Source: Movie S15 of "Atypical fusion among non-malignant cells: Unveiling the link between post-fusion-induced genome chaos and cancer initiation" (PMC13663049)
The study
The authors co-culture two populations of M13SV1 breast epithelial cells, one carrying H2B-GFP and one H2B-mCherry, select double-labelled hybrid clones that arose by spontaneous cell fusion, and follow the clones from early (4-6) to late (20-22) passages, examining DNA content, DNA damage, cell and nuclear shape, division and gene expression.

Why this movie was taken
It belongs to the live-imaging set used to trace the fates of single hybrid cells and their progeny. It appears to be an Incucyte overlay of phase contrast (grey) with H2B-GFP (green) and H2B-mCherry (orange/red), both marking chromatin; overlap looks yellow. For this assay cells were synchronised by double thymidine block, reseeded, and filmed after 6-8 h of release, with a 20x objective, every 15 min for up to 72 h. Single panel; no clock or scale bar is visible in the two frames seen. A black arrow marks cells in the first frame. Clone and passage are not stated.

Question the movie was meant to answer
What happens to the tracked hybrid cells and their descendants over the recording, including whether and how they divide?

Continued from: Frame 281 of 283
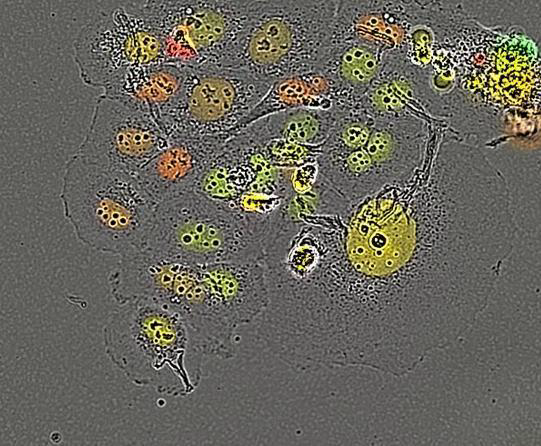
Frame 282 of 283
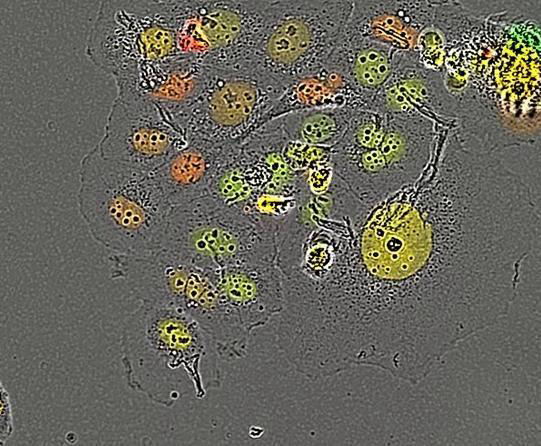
Within these 15 minutes the hybrids stay in interphase, and no cell rounds, divides or newly dies. The lower founder's progeny keep nucleolated nuclei and thin, spread lamellae. The three small H2B-GFP-rich nuclei hold the same tight cluster, further supporting a trinucleate cell that outlasts its faulty division.

In the debris-covered clump, the elongated nucleus now looks like two rounded parts. Changing overlap with a strand and dead body could reveal two nuclei or one lobed nucleus, so this is not a new division.

The giant remains undivided about 69 h after birth. Her intact nucleus covers roughly five to seven times the area of many nuclei in the patch, about four times its own area at 7.5 h, and keeps one dominant nucleolus. Its H2B signal has thinned only modestly over that growth, so total tagged histone has risen about threefold. That is more than flattening alone would give and fits extra DNA from endoreplication, but reporter can accumulate without replication. Small folds appear at her lower lamella, probably actin ruffles, so she is still active. The strand from the clump pulls slightly away from her nucleus, again fitting loose attachment.

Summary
Each hybrid carries chromatin from two fused cells, which the mitotic machinery must partition. The arrowed founder divided at about 0.75 h and its lower neighbour at 8 h, but their lineages diverged. One daughter of the arrowed founder collapsed by 13.5 h, probably dying. The other stayed motile and undivided for about 69 h, while her nucleus grew about fourfold in area, to five to seven times that of many neighbouring nuclei.

The lower founder's daughters divided together at 29.25 h into four granddaughters, which formed a contacting patch. One granddaughter's nucleus then lobed in interphase, apparently splitting in two by about 43 h, before she probably divided into three. Later divisions, at about 45-48, 56 and 63-64 h, mixed clean bipolar splits with probable multipolar or incomplete ones, leaving apparent binucleate cells. After an unequal division near 68 h, three nuclei remained clustered in one apparent cytoplasm to 70.25 h. Surplus centrosomes or chromosomes could cause this, but neither is resolved. Several untracked hybrids died. Cells generally rounded for mitosis and re-spread afterward, so adhesion recovered even after faulty division. From about 62 h, strongly H2B-mCherry-rich cells entered from outside and joined the patch.

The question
The movie answers the question partly. Tracked hybrids can divide repeatedly: one founder expands through several rounds (frames 33, 118, 183-191, 225 and 253-256), while the other leaves one dead daughter and one giant, undivided survivor (frames 54 to 282). The paper uses this same recording as Movie S6, captioned as a hybrid that underwent endocycle and formed a big nucleus, which fits the giant. Division is often bipolar but sometimes abnormal: a probable tripolar split (frame 191), likely binucleate cells (frames 197-249) and a likely trinucleate cell (frames 275-282).

Parentage becomes uncertain after about 45 h where cells overlap and debris covers them, and immigration means the final patch is not one clone. Spindles, chromosome numbers and DNA synthesis are not visible. One movie cannot give frequencies, and the clone and passage are unstated.

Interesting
1. The giant's nucleus grows without visible mitosis, while she stays motile, and her total H2B signal rises about threefold. That leans toward endoreplication, as the authors' Movie S6 caption says, but arrested cells can also enlarge and accumulate reporter. EdU labelling, a FUCCI reporter, DNA quantification and p21 staining would separate these.

2. Cells with abnormal nuclei re-enter mitosis and divide abnormally: one with an interphase-lobed nucleus (frames 168-191) and one apparently binucleate after a failed furrow (frames 187-258). M13SV1 cells carry SV40 large T antigen (PMC2989327), which binds p53. In other tetraploid cells, disabling p53 barely changed mitotic entry but increased multipolar mitosis by impairing centrosome clustering (PMC3208627), so weak clustering is a reasonable guess here. My confidence is moderate because cells overlap. Live centrosome, tubulin and membrane markers would test it.

3. H2B-mCherry to H2B-GFP balance follows family. The founder's two daughters look alike (frames 73-101), but one daughter's descendants become H2B-GFP-richer and the vacuolated daughter's become H2B-mCherry-richer by frame 199. The strongest H2B-mCherry cells at the end are immigrants and must be left out. Unequal loss of transgene-bearing chromosomes is possible, as is heritable expression change. My confidence in a genetic cause is low. FISH for the integration sites, or single-cell DNA sequencing of tracked progeny, would test it.

